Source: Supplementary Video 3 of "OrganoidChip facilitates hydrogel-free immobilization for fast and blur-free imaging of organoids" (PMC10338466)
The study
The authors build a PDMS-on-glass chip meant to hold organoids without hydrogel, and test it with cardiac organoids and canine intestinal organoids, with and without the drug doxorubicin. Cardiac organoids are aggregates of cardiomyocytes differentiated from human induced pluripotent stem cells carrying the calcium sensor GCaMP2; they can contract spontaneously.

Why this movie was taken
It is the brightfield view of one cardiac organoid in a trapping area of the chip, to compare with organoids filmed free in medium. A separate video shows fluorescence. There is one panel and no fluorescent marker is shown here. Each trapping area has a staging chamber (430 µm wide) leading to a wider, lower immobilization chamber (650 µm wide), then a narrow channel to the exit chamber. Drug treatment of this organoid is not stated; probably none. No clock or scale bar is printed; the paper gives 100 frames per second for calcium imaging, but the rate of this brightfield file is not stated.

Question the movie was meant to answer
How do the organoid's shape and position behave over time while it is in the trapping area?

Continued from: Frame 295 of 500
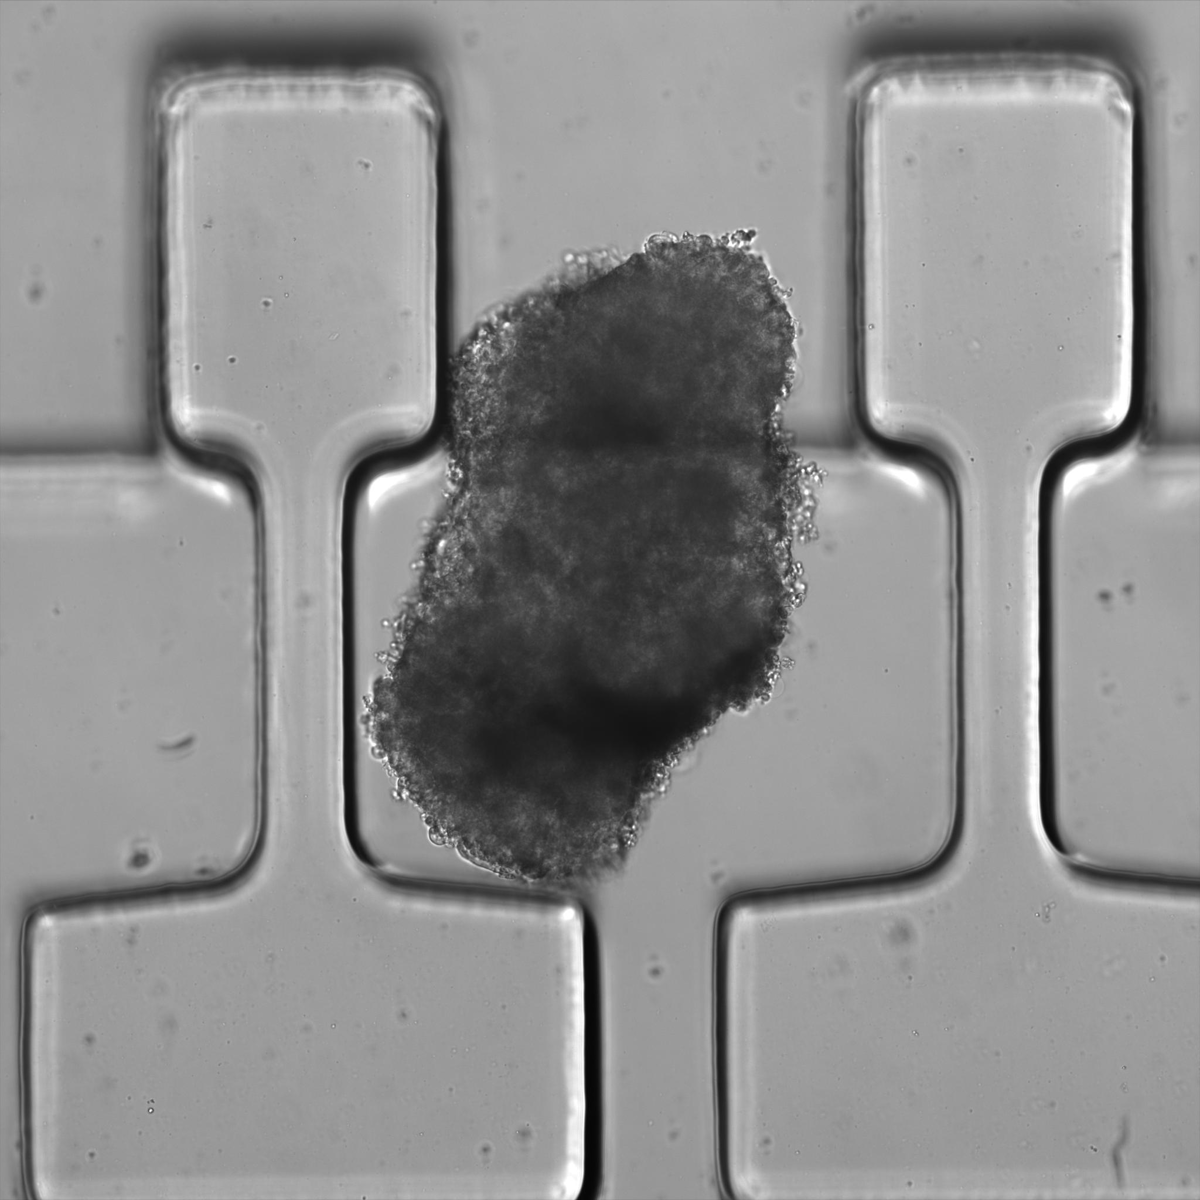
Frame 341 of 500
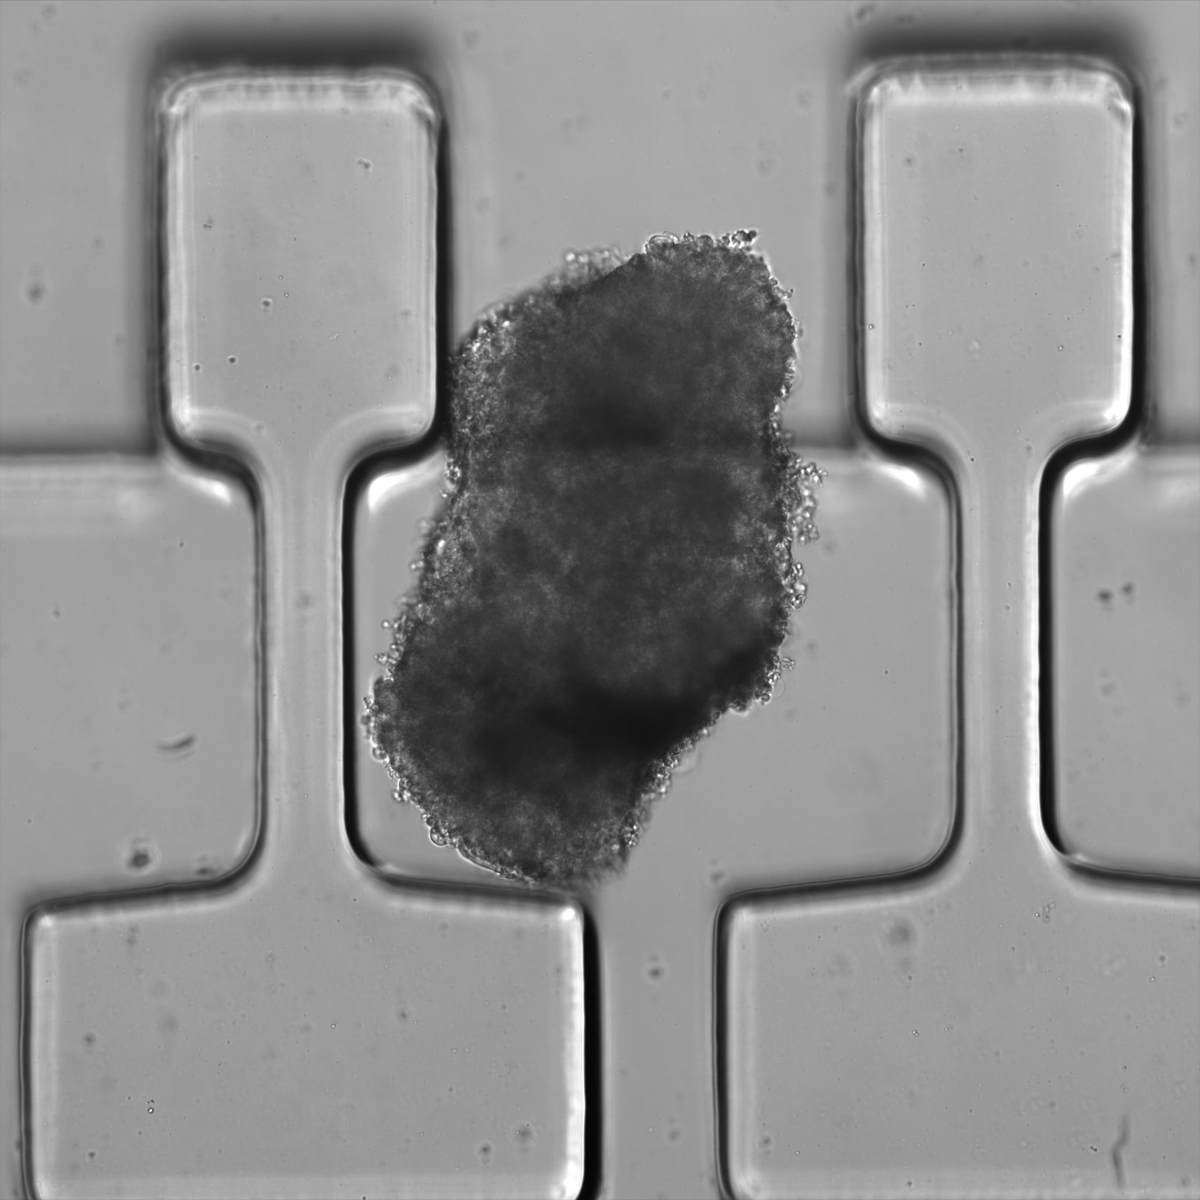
The organoid stays at rest until about frame 336, then starts a second beat. By frame 341 about a fifth of a full deformation has developed. The exit end is sliding toward the channel mouth, the lower corner-side flank is leaving the side wall, and the dark spot is moving toward the corner-side flank. The staging end is again among the last parts to move, while the flank against the corner wall in the staging chamber again leads.

That repeated order suggests a fixed arrangement of activation, contractile cells or mechanical resistance instead of random twitching. The onsets are 191 frames apart. At 100 frames per second this is about 1.9 s, or roughly 31 beats per minute, but one interval cannot establish a regular rhythm. The slow pacing lies within the reported spread for human iPSC-derived cardiac tissues, from about 11 per minute in mixed organoids to 60 in pure spheroids (PMC6622471).

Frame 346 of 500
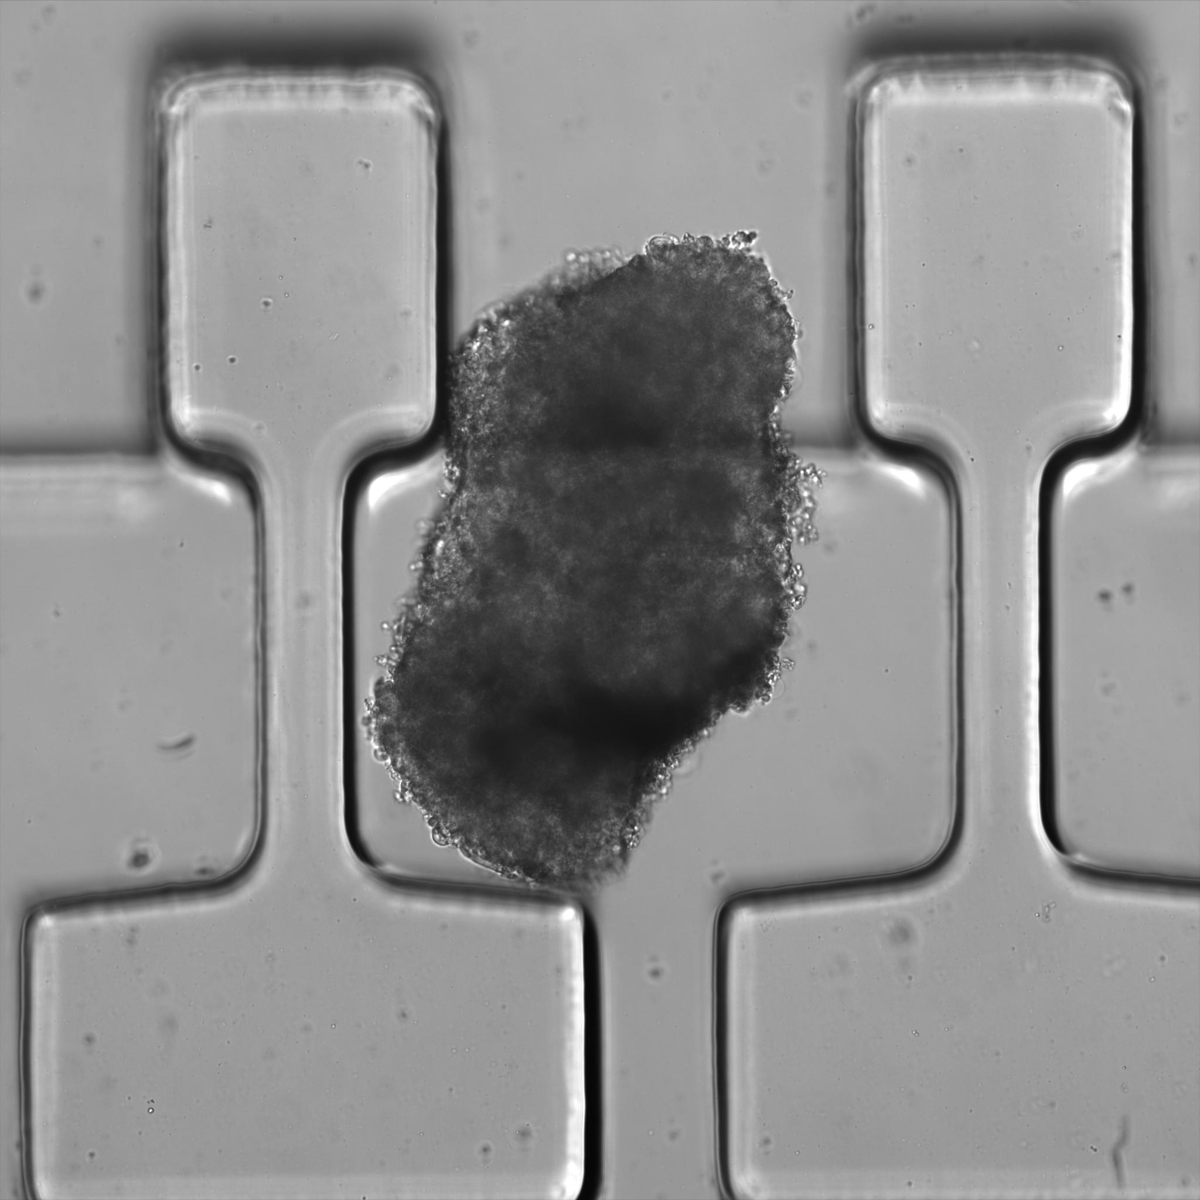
The second contraction is in its fastest phase. Over these five frames the deformation more than doubles to about half its full size. The lower corner-side flank and the exit end have each moved about 3 µm, and the dark spot nearly 3 µm toward the corner-side flank. The staging end has now begun to withdraw toward the step.

At 100 frames per second this takes about 0.05 s, the same speed as in the first beat. Calcium release and the number of force-producing cross-bridges have therefore probably recovered fully during the pause. The rounded rim cells move with the edge, and the chamber walls stay still, so this is again active deformation of the tissue.

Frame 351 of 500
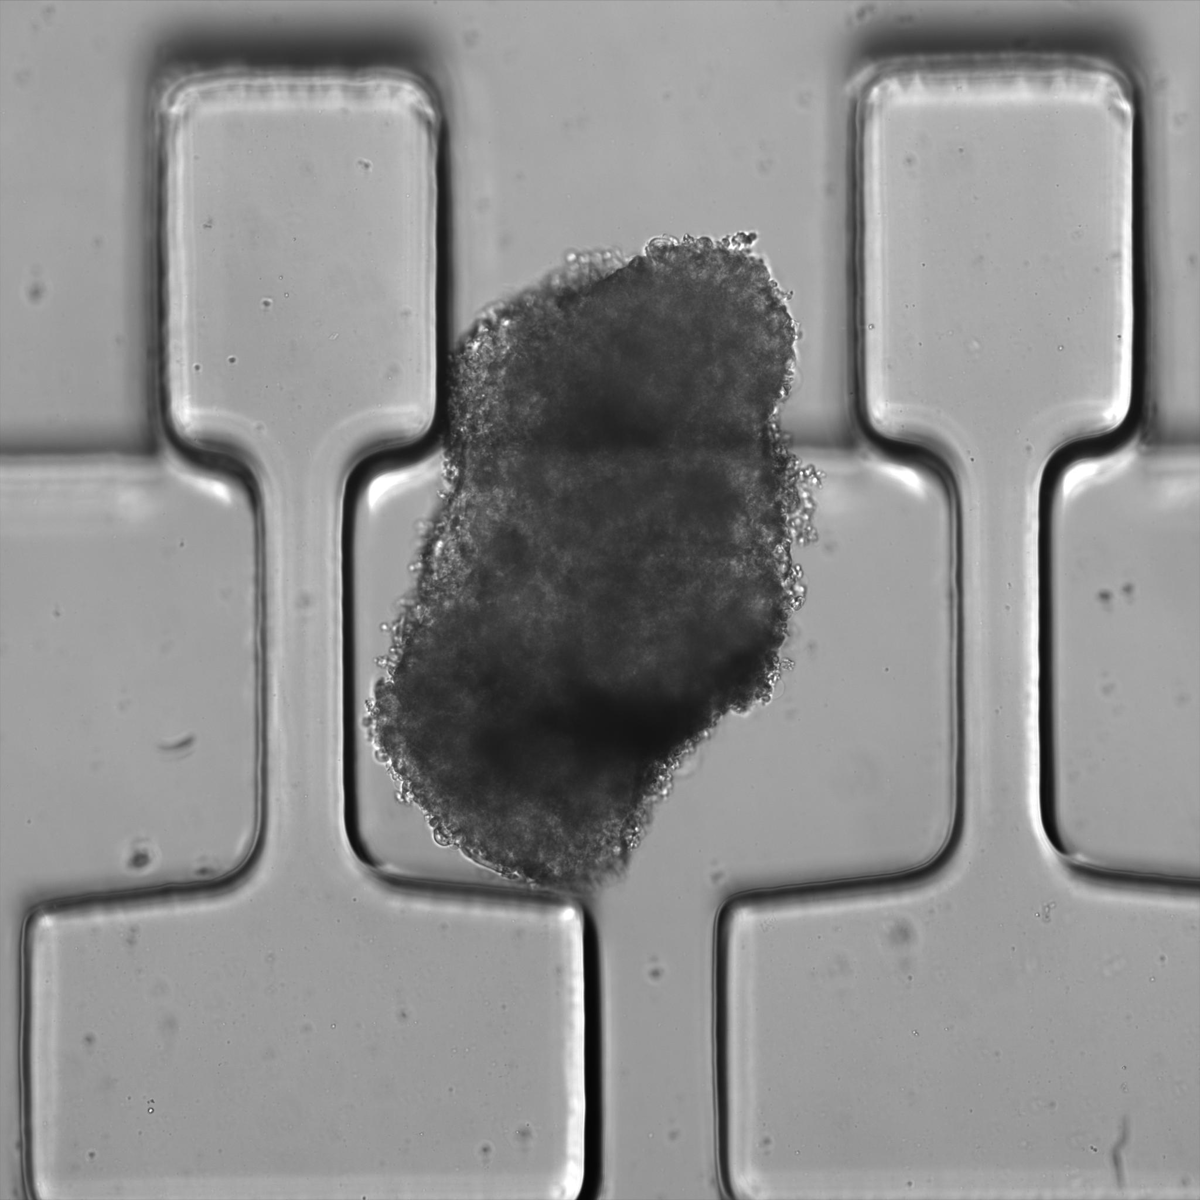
The second contraction continues and is about three-quarters complete. The dark spot, the lower corner-side flank and the exit end have each moved over 4 µm, and the staging end has withdrawn over 2 µm toward the step. The corner-side flank just beyond the step is bulging outward again.

The same uneven pattern has now appeared twice, so it belongs to the organoid and its seat and is not a chance event in one beat. Differences in contractile strength, stiffness or wall contact could all produce it. At 100 frames per second the beat is about 0.15 s old and is starting to slow as it nears its peak.

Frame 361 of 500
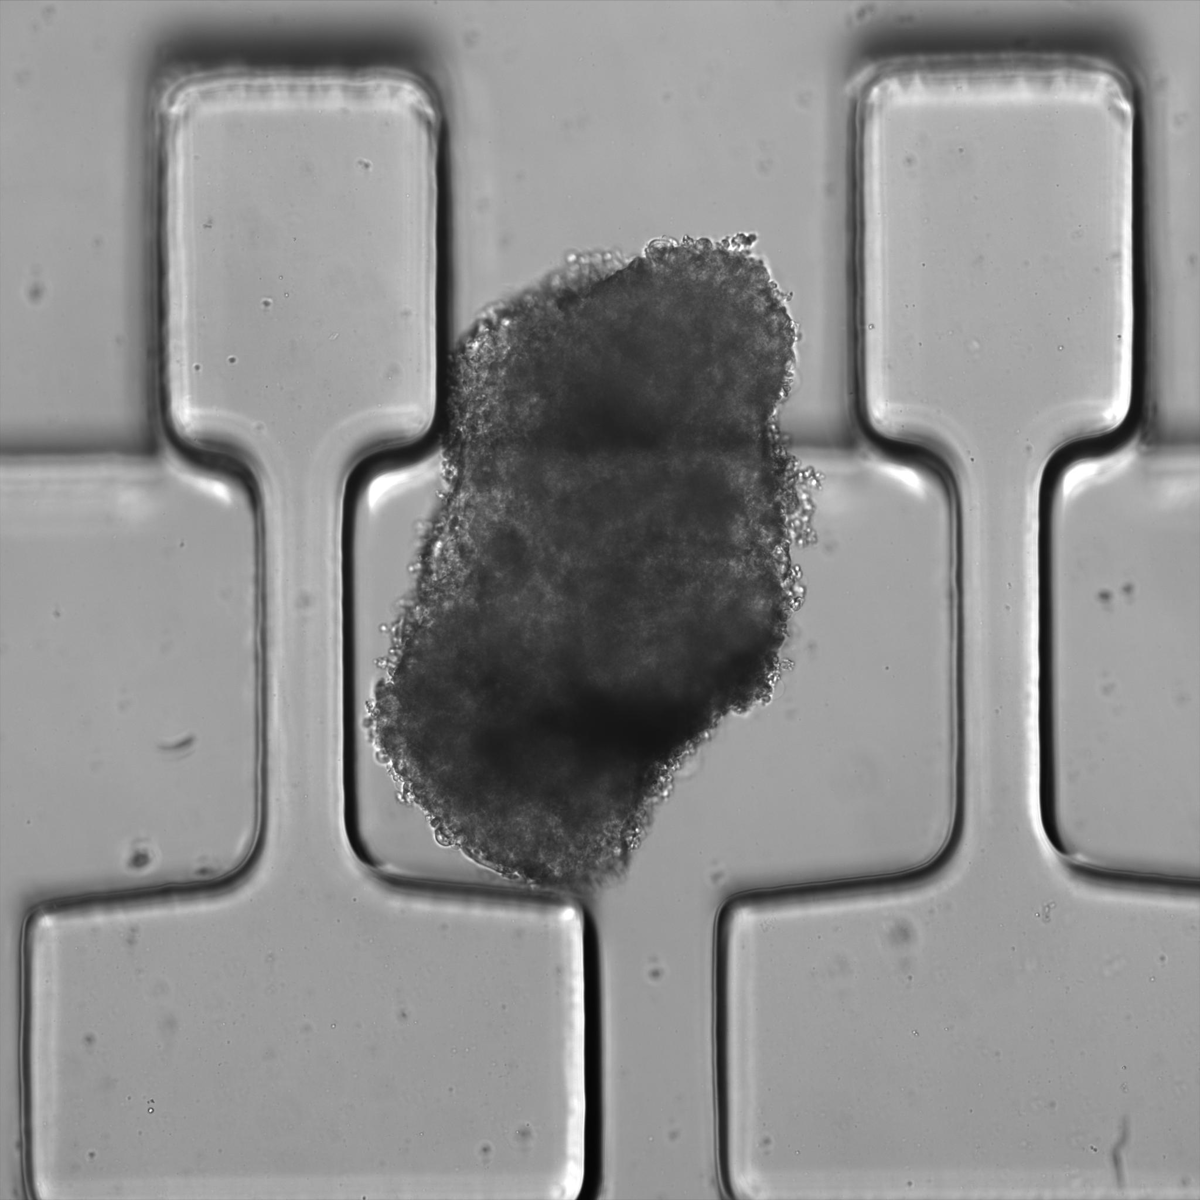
The organoid nears the peak of its second contraction, with movement almost stopped by frame 361. The lower corner-side flank has drawn about 6 µm from the side wall, the dark spot has shifted over 5 µm toward the bulging corner-side flank, and the exit end again presses nearly 6 µm toward the channel mouth while the staging end withdraws.

Each part reaches nearly the same displacement as in the first beat, so the cardiomyocytes developed about the same force against about the same resistance. That argues against fatigue, growing slack or a loosening seat over these two beats. At 100 frames per second this point is about 0.25 s after onset. Elastic tension stored in the tissue and its contacts can now drive the return.

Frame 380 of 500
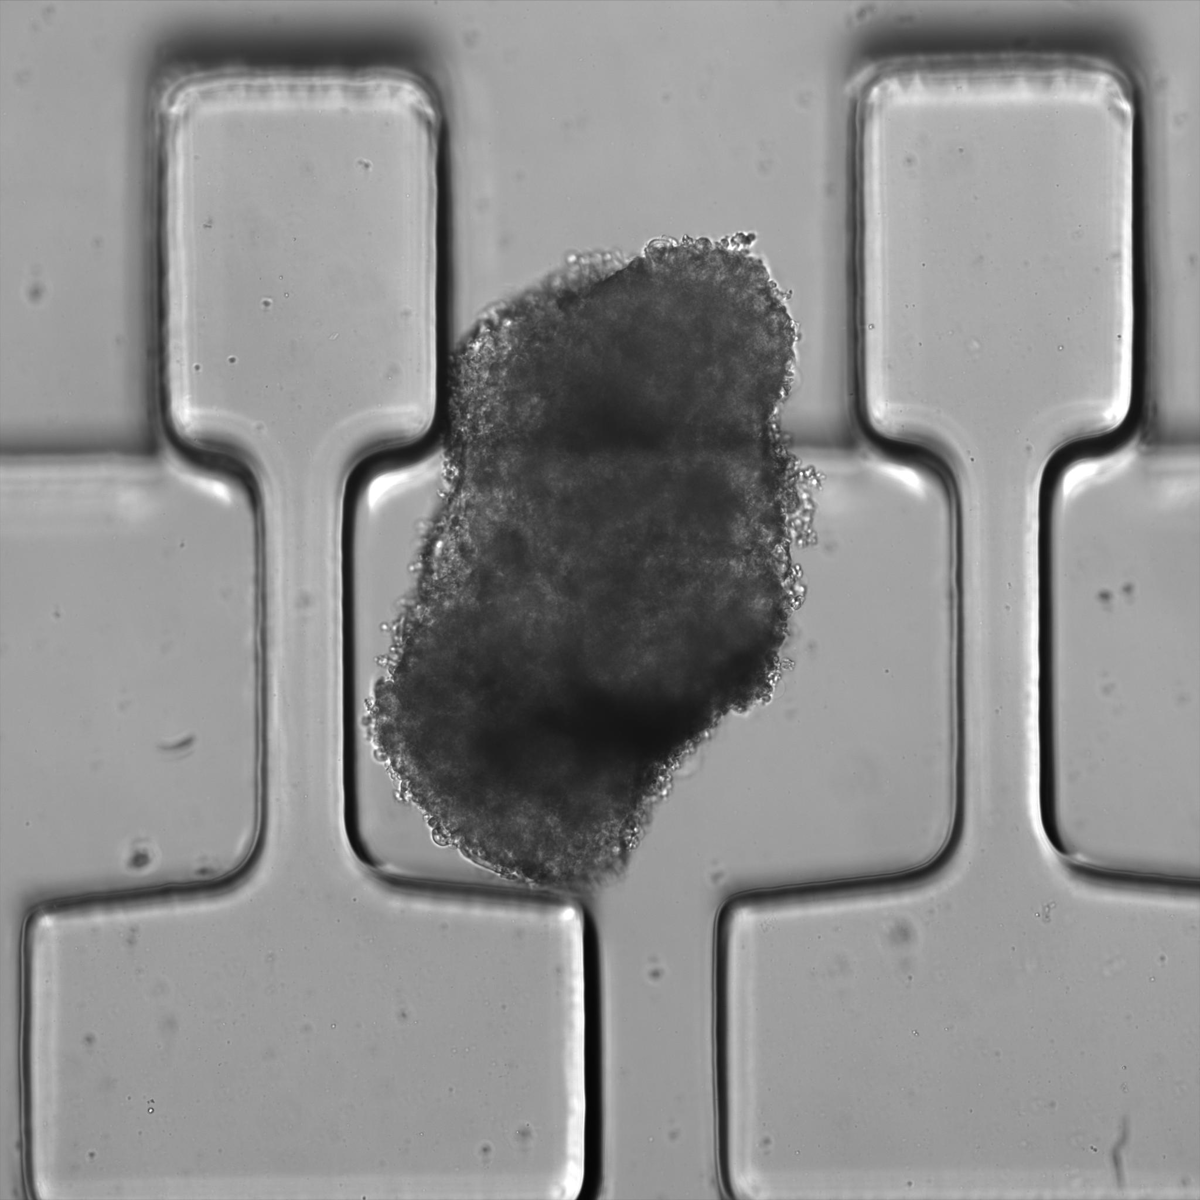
The organoid passes its second peak at about frame 366 and begins to relax. By frame 380 about 70% of the deformation remains. The lower corner-side flank again recovers first, already over 2 µm back toward the side wall, while the bulge just beyond the step persists.

The repeated early release of the exit part strengthens the idea that its cardiomyocytes clear calcium or lose force sooner than those elsewhere. A purely mechanical cause, such as less resistance on that side, remains possible. At 100 frames per second the rise from onset to peak again takes about 0.3 s. The exit end is withdrawing from the channel mouth, so its push was once more reversible.

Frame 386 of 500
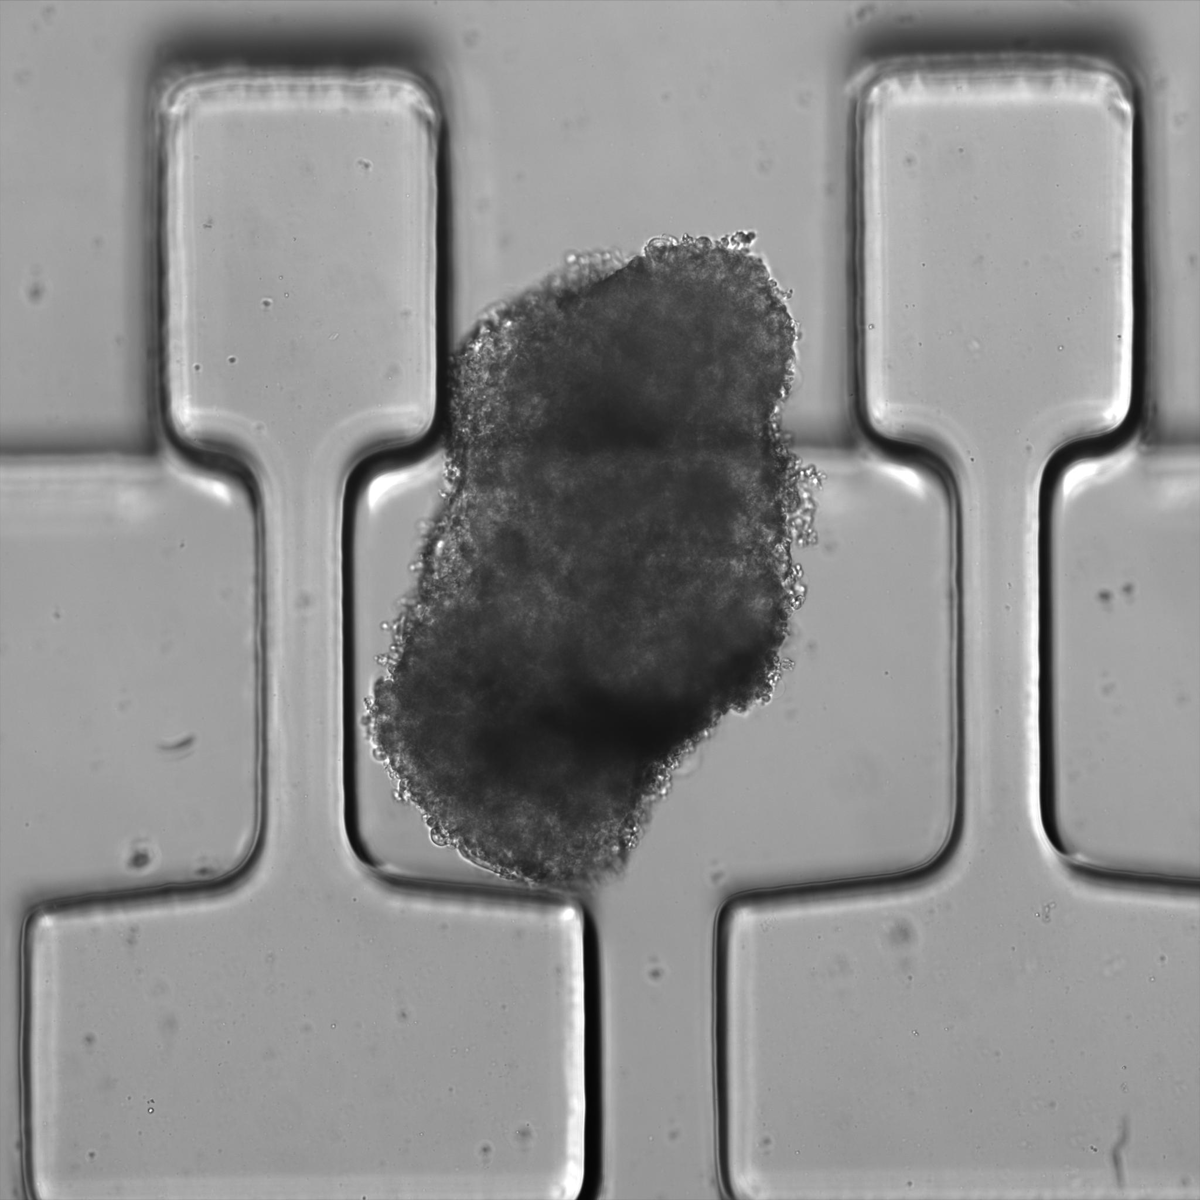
The second relaxation is at about its midpoint, with half of the deformation remaining by frame 386. The lower corner-side flank is within about 2 µm of rest, while the bulge beyond the step, the dark spot and the exit end have about 2.5 µm still to recover.

The recoil is again slower than the contraction upstroke, consistent with calcium removal, cross-bridge detachment and elastic recoil setting its pace. At 100 frames per second this is 0.2 s after the peak, the same timing as before. The rounded rim cells return with the edge and none is seen to detach.

